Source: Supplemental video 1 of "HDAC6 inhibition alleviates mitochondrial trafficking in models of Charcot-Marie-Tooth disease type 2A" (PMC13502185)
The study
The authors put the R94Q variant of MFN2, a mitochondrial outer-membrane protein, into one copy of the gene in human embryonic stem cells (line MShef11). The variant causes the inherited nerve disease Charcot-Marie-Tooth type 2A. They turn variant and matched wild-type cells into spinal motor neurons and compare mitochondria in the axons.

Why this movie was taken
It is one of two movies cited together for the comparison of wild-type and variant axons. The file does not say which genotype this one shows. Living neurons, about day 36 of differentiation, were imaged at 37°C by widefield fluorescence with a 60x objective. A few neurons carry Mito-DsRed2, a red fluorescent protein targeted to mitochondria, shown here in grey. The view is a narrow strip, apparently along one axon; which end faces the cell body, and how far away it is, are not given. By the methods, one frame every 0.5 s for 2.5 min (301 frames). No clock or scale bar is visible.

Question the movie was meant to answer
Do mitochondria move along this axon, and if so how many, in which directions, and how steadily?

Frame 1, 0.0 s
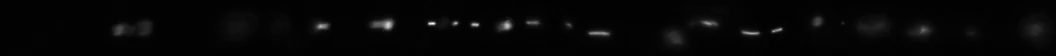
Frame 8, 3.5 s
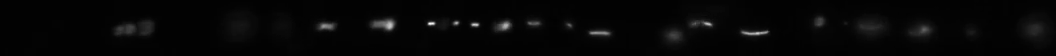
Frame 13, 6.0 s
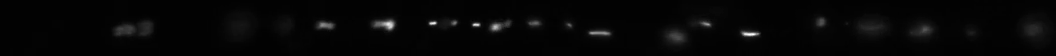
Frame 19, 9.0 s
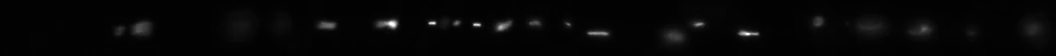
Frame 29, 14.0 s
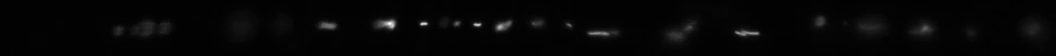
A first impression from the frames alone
A 'parked' mitochondrion swings slowly back and forth about twice, far more slowly than the motor runs. Seen: the dot drifts about two of its own lengths toward the end cluster by ~25 s, returns near its start by ~42 s, drifts out again by ~75 s and is back, slightly past its start, by ~101-107 s. Nearby dots barely move, so stage drift or whole-axon motion is unlikely. Inference: a tethered mitochondrion may be under a slowly alternating load (balanced opposing motors, or an anchor on moving actin or microtubules). If so, 'stationary' would include a slow oscillating state that stop-and-go scoring misses. Caveat: travellers cross it at ~83 s and later, so identity is inferred after that, and two cycles do not establish a period.

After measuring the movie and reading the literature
A resident mitochondrion shuttles twice around its spot
One small mitochondrion in a human nerve fibre that would pass for parked moved about two of its own lengths away and back, twice in under two minutes; this is a real but single example, most likely of known local back-and-forth movement, and not an established rhythm.

Mitochondria that do not travel along an axon are usually scored as stationary. The first reader noticed one small resident that seemed to swing out and back twice. Tracking shows that this happened, in 1 of 22 residents followed in two films. The dot left its place at about 9 s, moved 15.6 px (2.2 of its own lengths) by 25 s, was back by 41 s, waited, left again after 54 s, was 14 px away by 76 s and home, slightly beyond its start, by 102 s. The strip drifted by only 4 px, and the residents at 456, 475 and 569 made no such excursion. A traveller passes at about 87 s, but the two bodies are resolved on both sides of the crossing. After 117 s the dot merges with an arriving one.

What causes the motion is untested: nothing was perturbed and only mitochondria are labelled. On average the legs are at least ten times slower than a traveller (11.5 px/s). They may not be smooth. Fast one-second steps are more numerous than creep plus neighbour jitter predicts in 3 of 4 legs, yet the largest step is unusual in only 1 of 4. Brightness falls during the second excursion, so part of the path runs through depth.

Several measurements count against a special state. The total range and the number of reversals are what a random walk gives, velocity is only weakly correlated from one 2.5-s step to the next, and three other tracks in the pair of films vary more. A 57 s sinusoid fits far better than reshuffled steps, but against simulated persistent walks, and after allowing for 22 tracks, the chance value runs from about 0.007 to 0.26. The dot was also picked because it looked cyclic. With two unequal cycles, no period is established. The resident at 475 moves partly with it, but this fails a surrogate test (p=0.072) and the one between them does not follow. Irregular local shuttling of a weakly held mitochondrion is my best reading, at about even odds; a tether under alternating load is one untested version.

Supplemental video 2 shows no repeat (0 of 10 residents), and with genotypes unstated no comparison follows. The source paper counts only movement above 0.3 um/s and attributes slower movement to possible actin transport; its figures could not be opened and its supplement holds blots only. The nearest opened paper, on MitoQuant, already names an oscillatory 'dynamic pause' misread as stationary. What remains new is a longer, larger example in one organelle.

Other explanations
(1) Aperiodic random wandering that happened to turn four times: about 0.2. For: range, sign changes and weak velocity autocorrelation above; the dot was selected for looking cyclic. Against: a 57.5 s sinusoid explains 84% of its variance (83% at 55 s after drift removal), seen in 0 of 2000 reshuffles while the 21 other tracks give p>=0.078. With simulated persistent or confined walks, however, p is 0.0003-0.0027 at the observed persistence and up to 0.012 at strong persistence; multiplied by 22 tracks that is about 0.007 to 0.26, so no clock is shown. (2) Shared moving filament or local axon sliding: about 0.15. The resident at 475 correlates (r=0.63) but surrogate p=0.072 uncorrected for 21 comparisons, burst alignment p=0.056, and 456, lying between them, does not follow. (3) True slow oscillator: about 0.06. (4) Jostling by travellers: about 0.05; a traveller turns at x~447 at frame ~69, but the first return began at frame 52. (5) Stage drift or whole-axon motion: about 0.02. (6) Two mitochondria exchanging places before frame 232: about 0.02. Contributor, not an alternative: motion through depth, since relative brightness follows position (r=0.43; detrended 0.61) and falls to 0.58 in the second excursion.

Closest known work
Nearest, opened: PMC5084152, MitoQuant's 'dynamic pause': oscillatory motion without net displacement, earlier scored as stationary. Same class and same scoring worry; theirs is fast switching, typically <15 s, here 15-50 s per leg and about two lengths. What is left as new is only this time scale and reach in one organelle. Also opened: PMC6579510, slow directional states (~0.46 s, 0.30 um) and a citation of local 'wiggling' as a mode of anchorage; PMC3823856, docked mitochondria carried forward at 2-10 um/h, one-way and far slower; PMC9635824, axonal microtubule retrograde flow 0.23 um/min, one-way and slower; PMC10011603, syntaphilin as a static resistive anchor and TRAK avoiding tug-of-war in vitro, which weakens a simple tug-of-war reading; PMC4865487, stops and reversals, no slow oscillation in the passages read. Not opened: PMC8482798, MFN2 loss in human motor neurons.

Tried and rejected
Loose tracker swapped targets when travellers passed; replaced by a gated one. The idea that this dot is the most mobile resident is wrong: by drift-corrected SD it ranks 4th of the 22 tracks, though higher ranks include one-way moves and possible target switches. A smooth swing: partly rejected (fast-step excess in 3 of 4 legs) but the burst reading is also only partly supported (largest step significant in 1 of 4). A period: not established. Shared motion with neighbours: not established. Conversion to micrometres rests on an inferred 0.183 um pixel (11 um camera pixel / 60x) with no scale bar; with it 15% of 1-s windows exceed 0.3 um/s, with 0.108 um 4%, so whether the paper's scoring would miss this track was not tested. One script crashed part way and was rerun. Searches for slow oscillation of docked mitochondria found no exact match.

